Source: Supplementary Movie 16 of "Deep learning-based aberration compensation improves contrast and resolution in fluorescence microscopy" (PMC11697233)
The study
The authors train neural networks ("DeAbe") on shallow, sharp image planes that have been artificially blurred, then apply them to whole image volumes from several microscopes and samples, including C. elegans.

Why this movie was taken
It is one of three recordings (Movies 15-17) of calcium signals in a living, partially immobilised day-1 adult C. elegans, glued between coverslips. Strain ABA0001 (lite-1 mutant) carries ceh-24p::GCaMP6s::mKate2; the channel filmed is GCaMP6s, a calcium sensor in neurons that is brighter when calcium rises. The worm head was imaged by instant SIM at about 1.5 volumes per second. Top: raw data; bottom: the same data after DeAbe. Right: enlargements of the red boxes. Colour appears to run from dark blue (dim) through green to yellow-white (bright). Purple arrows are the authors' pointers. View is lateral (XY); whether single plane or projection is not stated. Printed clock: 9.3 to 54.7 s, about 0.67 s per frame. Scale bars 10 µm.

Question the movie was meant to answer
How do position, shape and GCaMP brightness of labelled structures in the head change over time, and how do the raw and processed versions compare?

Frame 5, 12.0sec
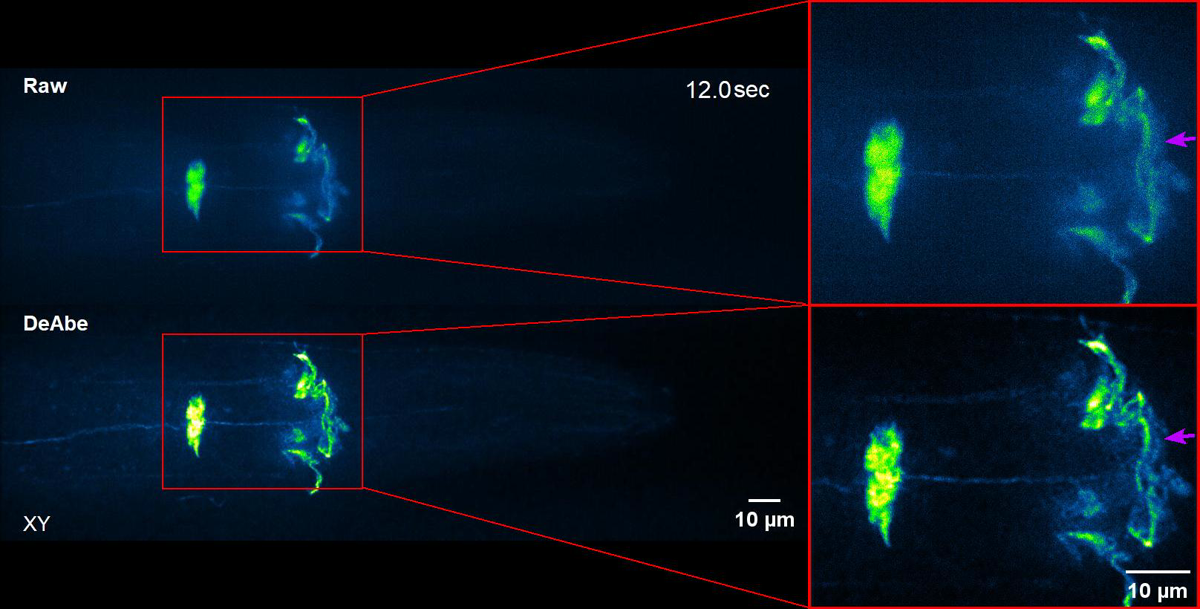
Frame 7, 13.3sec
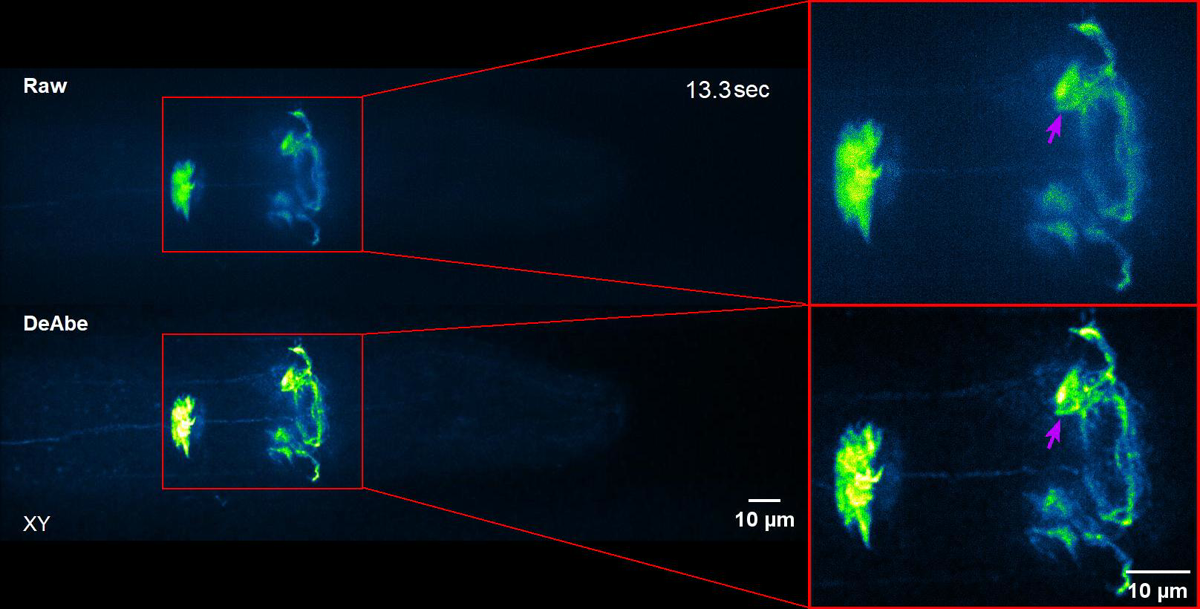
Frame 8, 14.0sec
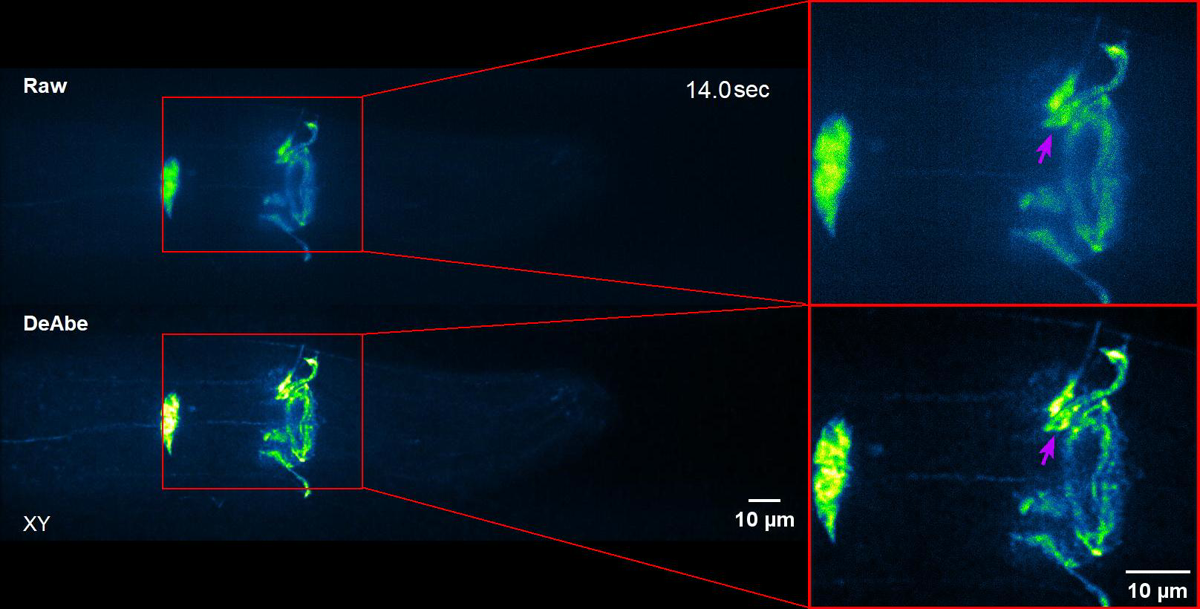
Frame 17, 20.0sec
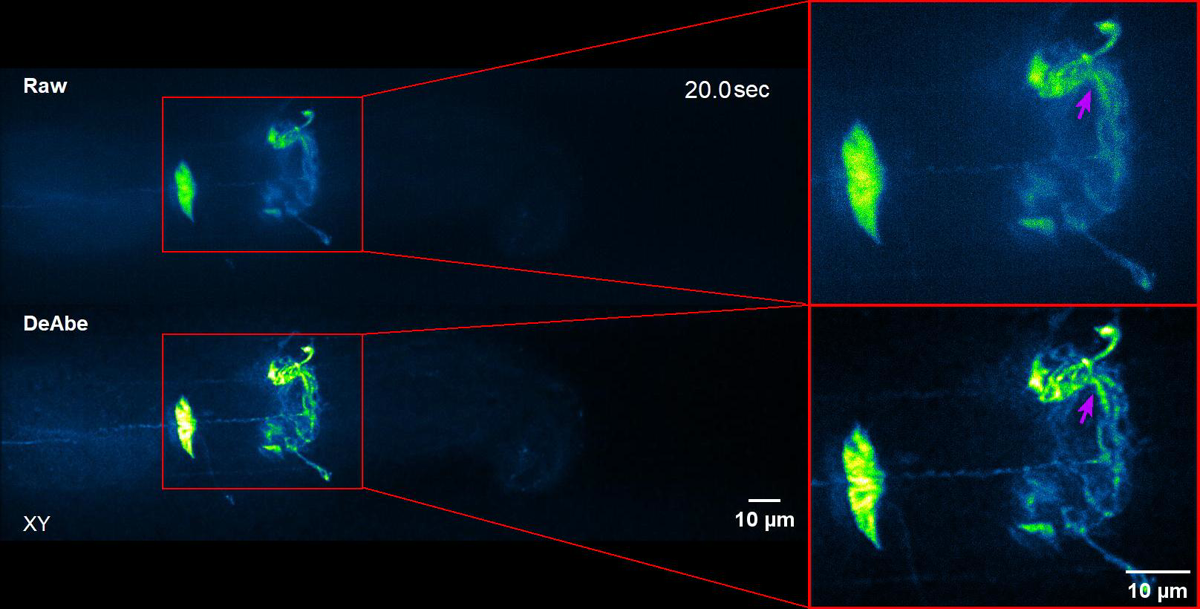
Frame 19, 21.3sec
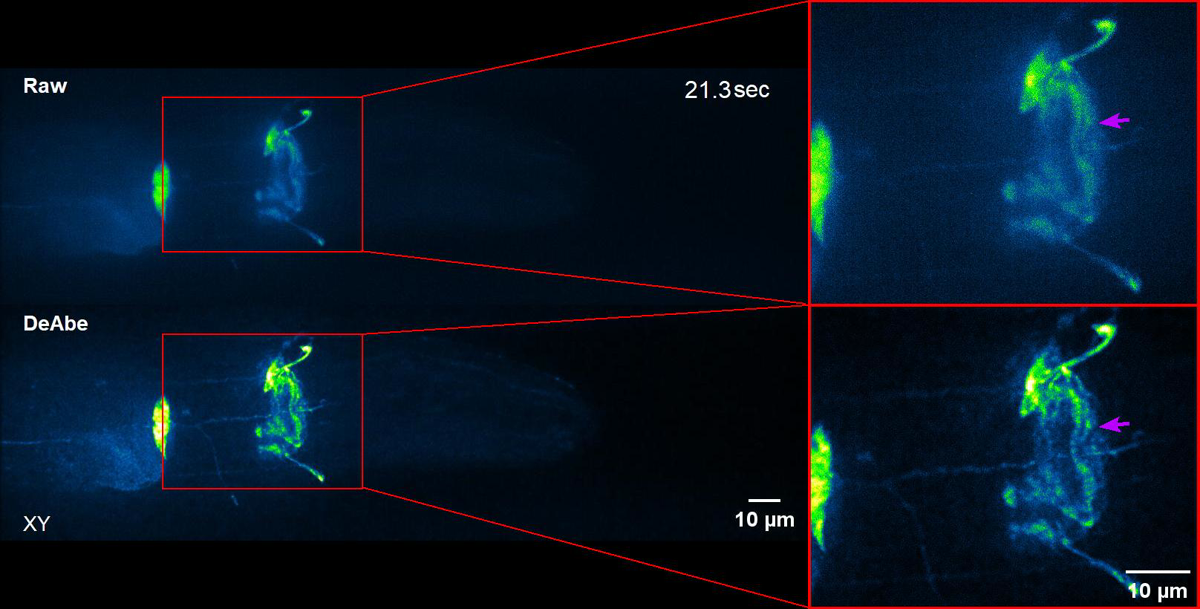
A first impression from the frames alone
Both neuronal rises and both falls coincide with a forward thrust of the ring or pharynx. Seen: the shared rises begin at about 10.7-12.0 s and 40.0 s as head and ring reach forward; the shared falls at 25.3 and 52.0 s occur as m8 jumps forward by about 8-9 µm. In between, the signal stays high or low through many bends. Other forward jumps (18.0, 23.3, 38.0, 48.7 s) cause no switch, so displacement alone is not sufficient. Inference: the neurons may occupy two calcium states, with switches tied to a particular motor event, either because a shared command drives both or because stretch feeds back to the neurons. Onsets about 29 s apart and falls about 27 s apart hint at a slow cycle, but there are only two. Roll or depth change during thrusts is the main rival.

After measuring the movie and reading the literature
Head neurons switch on and off during lunges
In one glued worm, a group of head neurons switched together between bright and dim calcium states, and all four switches in this clip happened as the nerve ring moved forward, although about half of the large forward moves brought no switch.

What cannot be tested comes first. There is one worm, no red reference channel, no cell identities and no crawling direction, so cause remains inference.

What is seen: the labelled head neurons sit in two states. On raw pixels the lower cell bodies are 2.3 times and the upper cluster 1.56 times brighter in the high state, while the pharyngeal muscle m8, carrying the same sensor, changes by 5%. The two groups move together (rho 0.78) and a long neurite between m8 and ring goes the other way. This opposite change argues against bleaching or focus, in a view that is a maximum projection. Roll is less well excluded: m8 brightness weakly follows the somata (rho 0.36).

Timed without reference to movement, the four switches fall at 12.0, 25.3, 40.0 and 52.7 s, and 4 of 4 coincide with forward ring steps of 3.3 to 5.3 µm. Circular shifts give p 0.014-0.043 for ring displacement but 0.07-0.10 for m8 displacement, with only 69 shifts and no correction for several tests. Against a tight link, 7 of 13 forward steps bring no switch and one fall begins a frame before its lunge; a smaller rise at 44.7 s has no lunge.

Movie 15 is the full recording, not a second animal. It adds one fall at 4.0-5.3 s with a forward step. An initial drop over 0-1.3 s comes with almost no ring movement. From 60 to 300 s, 41 m8 jumps of at least 5 µm occur without the joint sustained high state returning, though the upper cluster is partly raised at times. The proposed 27-29 s cycle is unsupported. Intestinal calcium waves are plain, but displacement and neurons are not measurably locked to them.

The preferred explanation, at about 50%, is ordinary: a change of motor command recruits the sublateral motor neurons together and also moves the neck. SIA neurons of the parent strain fire simultaneously, and SMD activity depends on command state even in immobilised worms. Stretch feedback, known for SMDD, poorly explains forward steps at both rises and falls. Chance overlap is the main rival.

The source paper plots a nerve-ring trace, but its fixed box includes gut and m8 and shows gut peaks, and the parts read report no link to movement. What is left beyond PMC5384828 is the pairing of sustained plateaus with lunges, in one worm: suggestive, not established.

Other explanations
Chance overlap of switches with frequent lunges (about 25%). For: 7 of 13 forward steps without a switch, m8 displacement p 0.07-0.10, 41 later jumps with no sustained high state, several uncorrected tests. Against: ring displacement p 0.014-0.043; the extra fall at about 5 s fits.

Roll or tilt changing projected brightness (about 10% as main cause). For: the ring opens into a loop in much of the high state, no red channel, m8 brightness weakly follows (rho 0.36). Against: somata are already brighter while the ring is one band at 11-12.7 s and 40-41 s (by eye); m8 changes only 5%; the neurite goes the opposite way.

Stretch feedback (about 8%). For: SMDD is stretch-sensitive. Against: forward steps go with both on and off switches, 7 of 13 do nothing, one fall leads its lunge. Not tested directly.

Intestinal calcium or defecation cycle driving both (about 5%). For: gut waves peak at 24.0 and 38.7 s, each 1.3 s before a switch. Against: the other lags are about +5 and -5 s, and wave-triggered averages are not significant (0-300 s, p 0.19-1.0; 390-709 s, p 0.13-0.97).

DeAbe artefact: excluded as the cause, since all measurements use raw panels.

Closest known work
Nearest: PMC5384828 (opened, passages): the same transgene goeIs247 in parent strain HBR1077. SIA neurons activate simultaneously, about 0.5 times per minute outside sleep, and with body flips. Same: joint activation of ceh-24 neurons linked with movement. Left as new: sustained high and low plateaus of about 13 s in an adult, with both on and off switches at forward ring steps, 4 of 4 in one worm.

PMC7014571 (opened, passages): SMD activity is nested in forward/reverse command states, moving or immobilised. Differs: no neck or pharynx displacement; no SIA/SIB result in the passages returned.

PMC6010301 (opened, passages): SMDD is proprioceptive; SMDD and SMDV in antiphase with head bends. Differs: here upper and lower groups change together.

PMC4657007 (opened, passages): defecation cycle coupled to reversals; a shared driver my test did not support.

PMC8439659 (not opened, abstract from search): population activity decodes velocity and curvature; background.

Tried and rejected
Gut-wave locking: 15 waves in 0-300 s and 11 in 390-709 s, not significant for m8, ring or neurons. The wave finder works, but there was no positive control for a displacement or neuronal response, so this null is weak.

27-29 s cycle: sustained high states do not return after 60 s, so unsupported; bleaching or loss of neuronal sensor signal could hide later ones. Around 57-60 s ring signal falls by about half with a 19 µm m8 shift; posture change makes it unusable as a switch.

Body-wave direction: midlines too noisy; the nose tracker returned no values. Mean m8 and ring positions hardly differ between states (0.9 and 1.6 µm).

Limits: upper-cluster reading at frame 47 missed the cluster and was interpolated; Movie 15 has isolated soma outliers at about 56, 94 and 217 s; only every second Movie 15 frame was available; intensity is the green channel of a colour table, not a calcium ratio. Bends during plateaus were judged by eye.

